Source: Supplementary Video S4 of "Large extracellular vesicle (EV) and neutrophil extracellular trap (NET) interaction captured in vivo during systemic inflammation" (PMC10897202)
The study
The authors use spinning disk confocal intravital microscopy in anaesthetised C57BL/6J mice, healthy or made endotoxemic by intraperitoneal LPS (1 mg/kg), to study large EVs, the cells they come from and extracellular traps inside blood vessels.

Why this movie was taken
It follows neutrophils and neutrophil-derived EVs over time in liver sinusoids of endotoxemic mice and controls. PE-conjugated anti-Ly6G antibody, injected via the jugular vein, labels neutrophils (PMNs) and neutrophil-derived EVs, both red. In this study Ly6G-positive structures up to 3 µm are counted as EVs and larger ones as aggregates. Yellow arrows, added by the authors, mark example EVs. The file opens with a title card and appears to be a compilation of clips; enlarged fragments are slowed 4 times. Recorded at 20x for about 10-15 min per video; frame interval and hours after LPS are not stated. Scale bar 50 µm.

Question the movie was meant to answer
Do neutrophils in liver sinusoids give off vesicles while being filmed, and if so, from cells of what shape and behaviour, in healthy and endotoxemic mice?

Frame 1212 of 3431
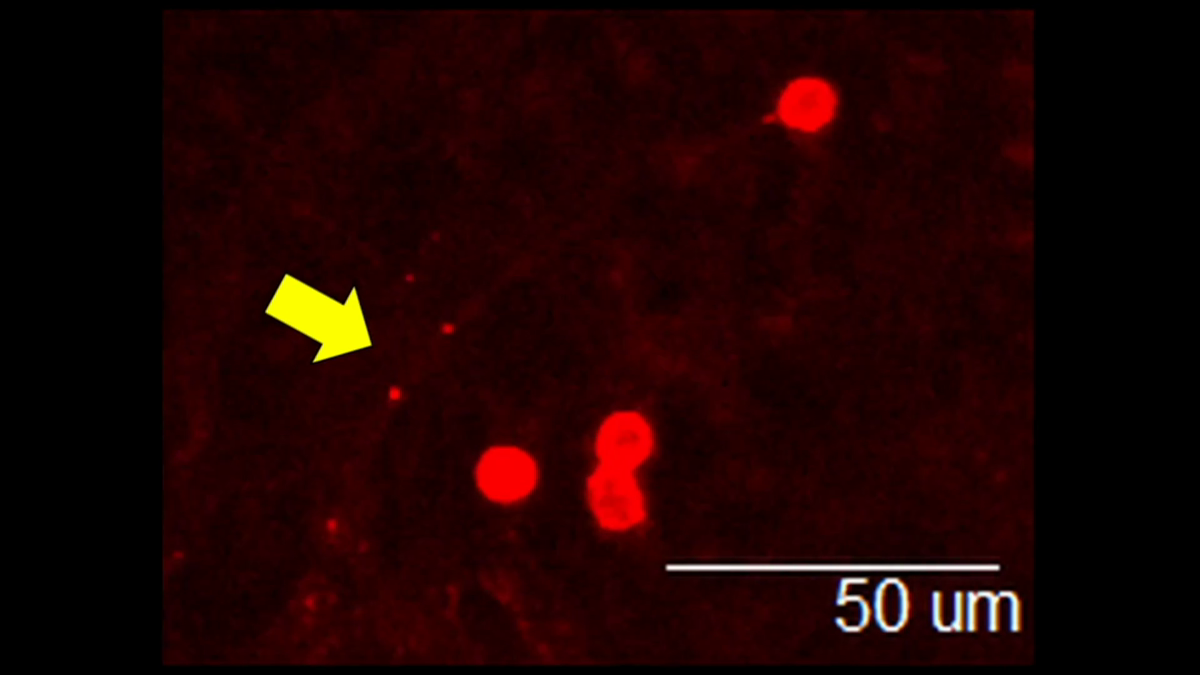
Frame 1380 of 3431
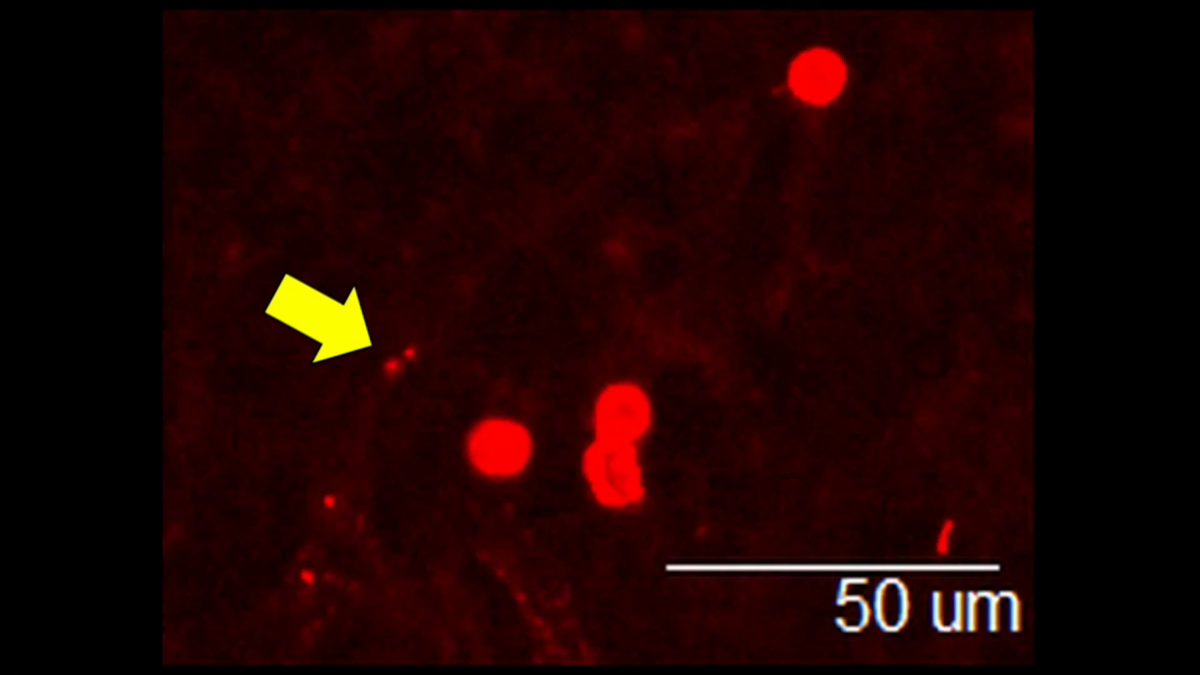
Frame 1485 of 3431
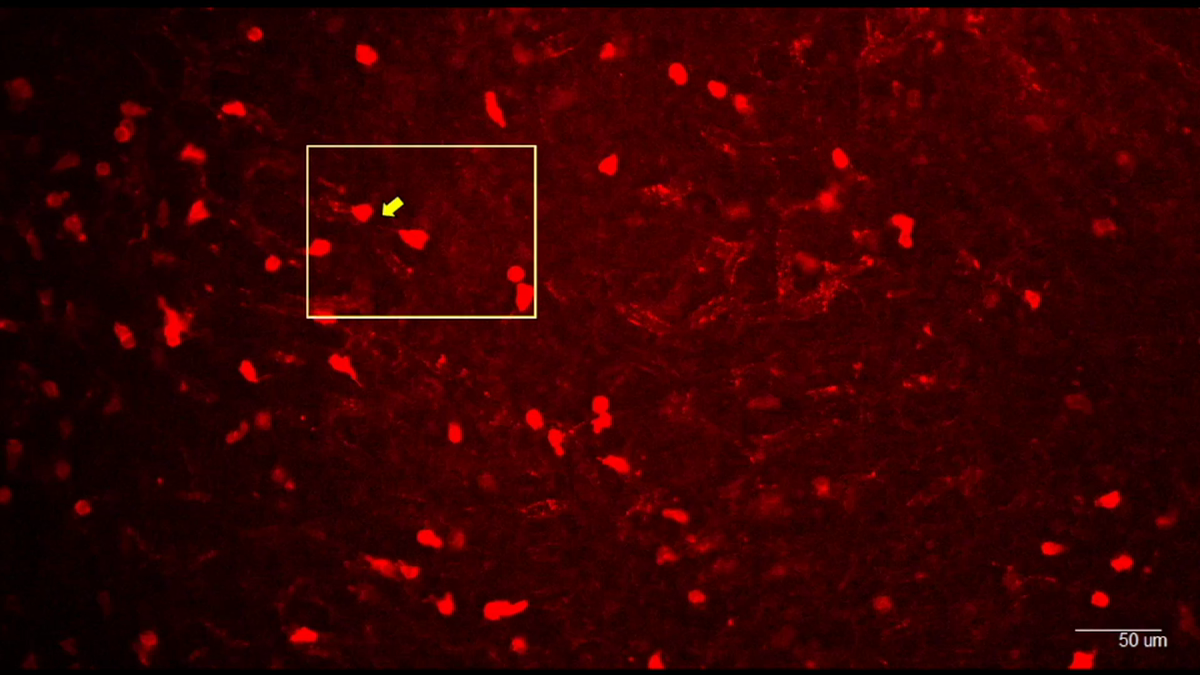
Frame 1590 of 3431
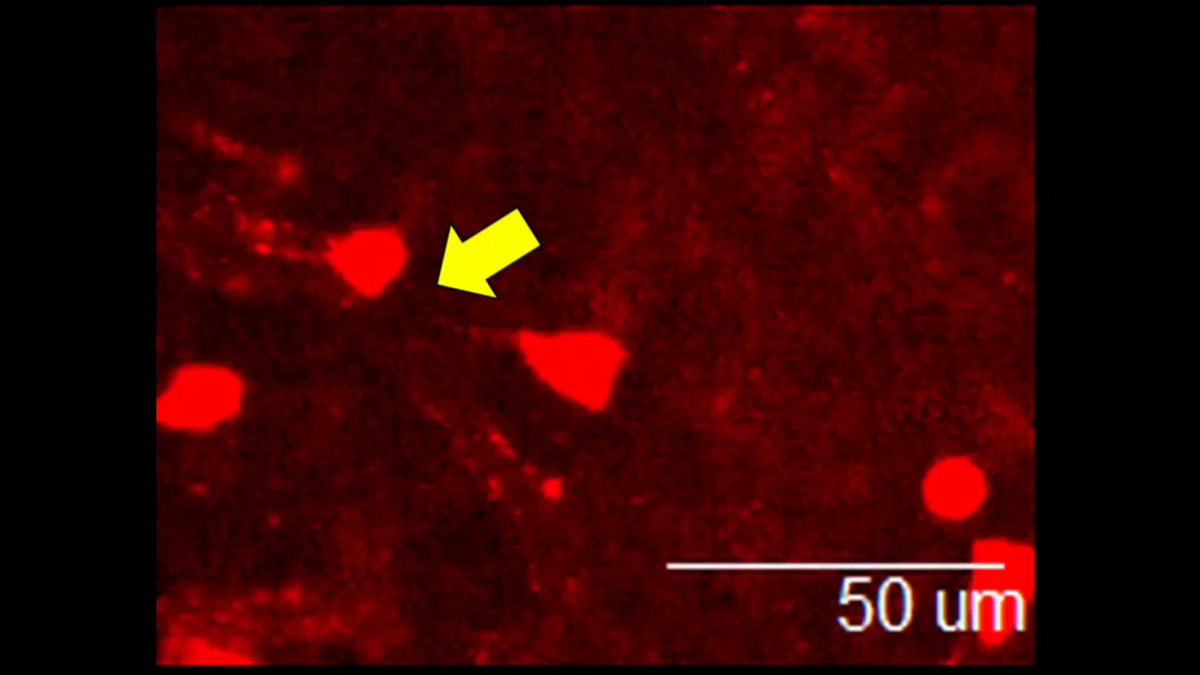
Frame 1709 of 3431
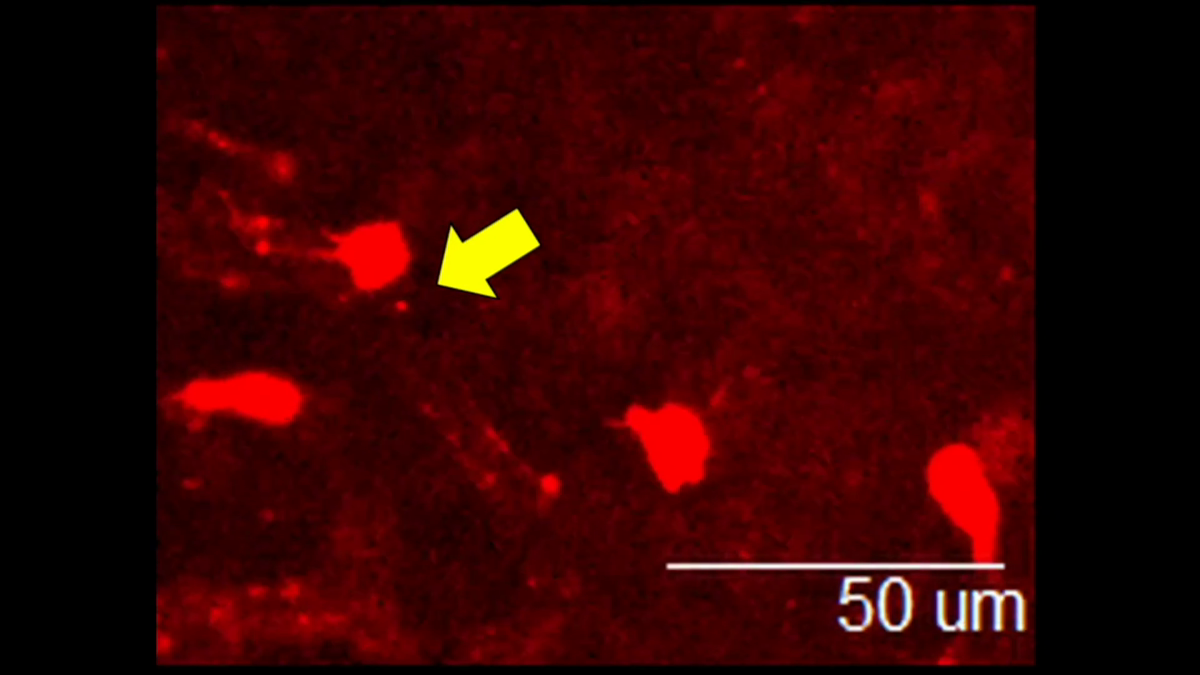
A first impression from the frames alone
Some beads come free, or remnants recoil, after the cell has stopped rather than during fast travel. Seen: at 24 h the cell is already at its final position with the bead still on its tail (3235), and the bead is gone from the tail by 3333 while the body barely moves. At 6 h the tail tip leaves a dot while the front is nearly stalled against another neutrophil. At 0 h the trailing dot moves toward the first bead only once the cell has slowed. Known: neutrophil rears retract by myosin contraction. Inference: there may be two release modes, traction while crawling and rear contraction on stopping. Stopping, for example on contact with another cell, would then be a trigger for shedding and would place vesicles near arrest sites. The notes treat these as separate events and do not draw out the shared timing.

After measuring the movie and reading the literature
Two neutrophil beads spring back after cells stop
In one mouse liver film, 2 of the 6 neutrophils examined had moved fast and stopped before a bead behind them sprang back along the cell's path, perhaps because a stretched membrane thread gave way, while others shed beads as they crawled.

What is untested comes first. No flow measurement, membrane dye, true time stamps or inhibitor is available, and the one direct look for a thread was inconclusive. Mechanism is therefore inference, and the count is small: 2 of 6 cells examined in one film.

The first reader proposed that beads come free after a neutrophil stops, through contraction of its rear. The timing is real in two cells. At 24 h the neutrophil makes its last jump at 3229 and stays still for about eight steps with a bead on its tail. At 3277 the bead leaves, runs backward along the path the cell had come by, slows and settles 38 um from the cell. An exponential approach fits better than constant speed. At 0 h the neutrophil leaps 31 um, stops, and three steps later a stationary dot moves 8 um away from the cell toward the first bead, while another dot appears behind the cell and merges into it.

Rear contraction predicts that the bead stays put; these beads move away from the cell. Release of tension in a stretched thread fits better. Evidence also runs against it: the 0 h line signal does not clearly vanish at the break, a faint spot was already near the 24 h end point, the 24 h track is uneven near the neighbour, a tail later reappears on that cell, and the implied threads are longer than the 30 um maximum reported in vitro. Carriage by flow and sliding along an intact thread stay open. I give the tether reading about 60% for these two cells.

The other four cells do not support a rule. The 6 h tailed cell meets a neighbour and its tail shortens about 10 um, perhaps by rear retraction, but it had left beads while crawling. Two more 6 h cells leave beads during steady advance, and at 0 h one cell's beads stay beside it. Even the 0 h traveller left its first bead on setting off. The clips were chosen by the authors, so stopping cannot be called a trigger. None of three other movies opened showed a recoiling bead, though only S5 was looked at for it.

The source paper reports release during rolling and crawling, without timing or recoil in the passages and figures read. Load-bearing tethers that break, leave pieces or retract are known, as are detached tails. What remains is a new setting: recoil after a stop, in liver sinusoids, in two cells.

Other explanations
1) Rear contraction on stopping (first reader): about 10% for the two travellers, since the beads move 8-28 um away from the cell rather than staying put. About 45% for the 6 h tailed cell, where the tip retracts about 10 um; myosin untested.
2) Bead freed and carried by flow, then caught: about 20% at 24 h. Flow direction unmeasured. Against: smooth slowing along the cell's own path. At 0 h, dots moving in opposite directions argue against flow alone.
3) Bead sliding along an intact thread: about 10%; the reappearing 24 h tail supports it.
4) Artefact of drift, splice, arrow change, masking or guided tracking: about 5%. The arrow changes at 3277 and near 1207; drift is small or common to objects, and the bead is visible without the tracker.
5) Chance ordering: two selected cells cannot establish a stop-release link; 2 of 6 cells shed during steady advance and the 6 h tailed cell also did so before contact.

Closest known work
Nearest opened: PMC8230032, review: neutrophil tethers bear load, break at the anchor or between anchor and cell, leave pieces (ENDS) that round up in about 4 h, and even long tethers retract given time. Left as new: in 2 cells, a bead springing back after the cell has stopped, in liver sinusoids, one in a healthy mouse.
PMC4928115 (opened): in vitro tethers 1.2-30 um, forward microjump on breaking, grape-like swellings. Same: load-bearing beaded tethers. Differs: rolling cells in a chamber; no bead left after arrest in passages read.
PMC7806483 (opened): trails from detached elongated uropods; nearest to the 6 h cells. Differs: no stop timing or recoil in passages read.
Search results only: PMC3808352 (uropod retraction via RhoA), PMC10431918 (uropod detachment), PMC9950420 and PMC7617726 (migrasomes and tension).

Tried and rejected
Rear contraction as the common cause: not favoured, since beads move away from the cell in both travellers. 'Beads come free after stopping rather than during travel' as a rule: rejected, 2 of 6 cells shed during steady advance and the 6 h tailed cell also did before contact. Drift and splices checked by frame differences and phase correlation. Unguided spot detection gave noise. An area tracker switched to the neighbour after about 3187 and those values were discarded. Thread measurement inconclusive. Not possible: shuffled-time test (too few events, no time stamps), flow direction, ROCK or myosin inhibition. Not done: 2 h cell, S2 content, tracking in S5.

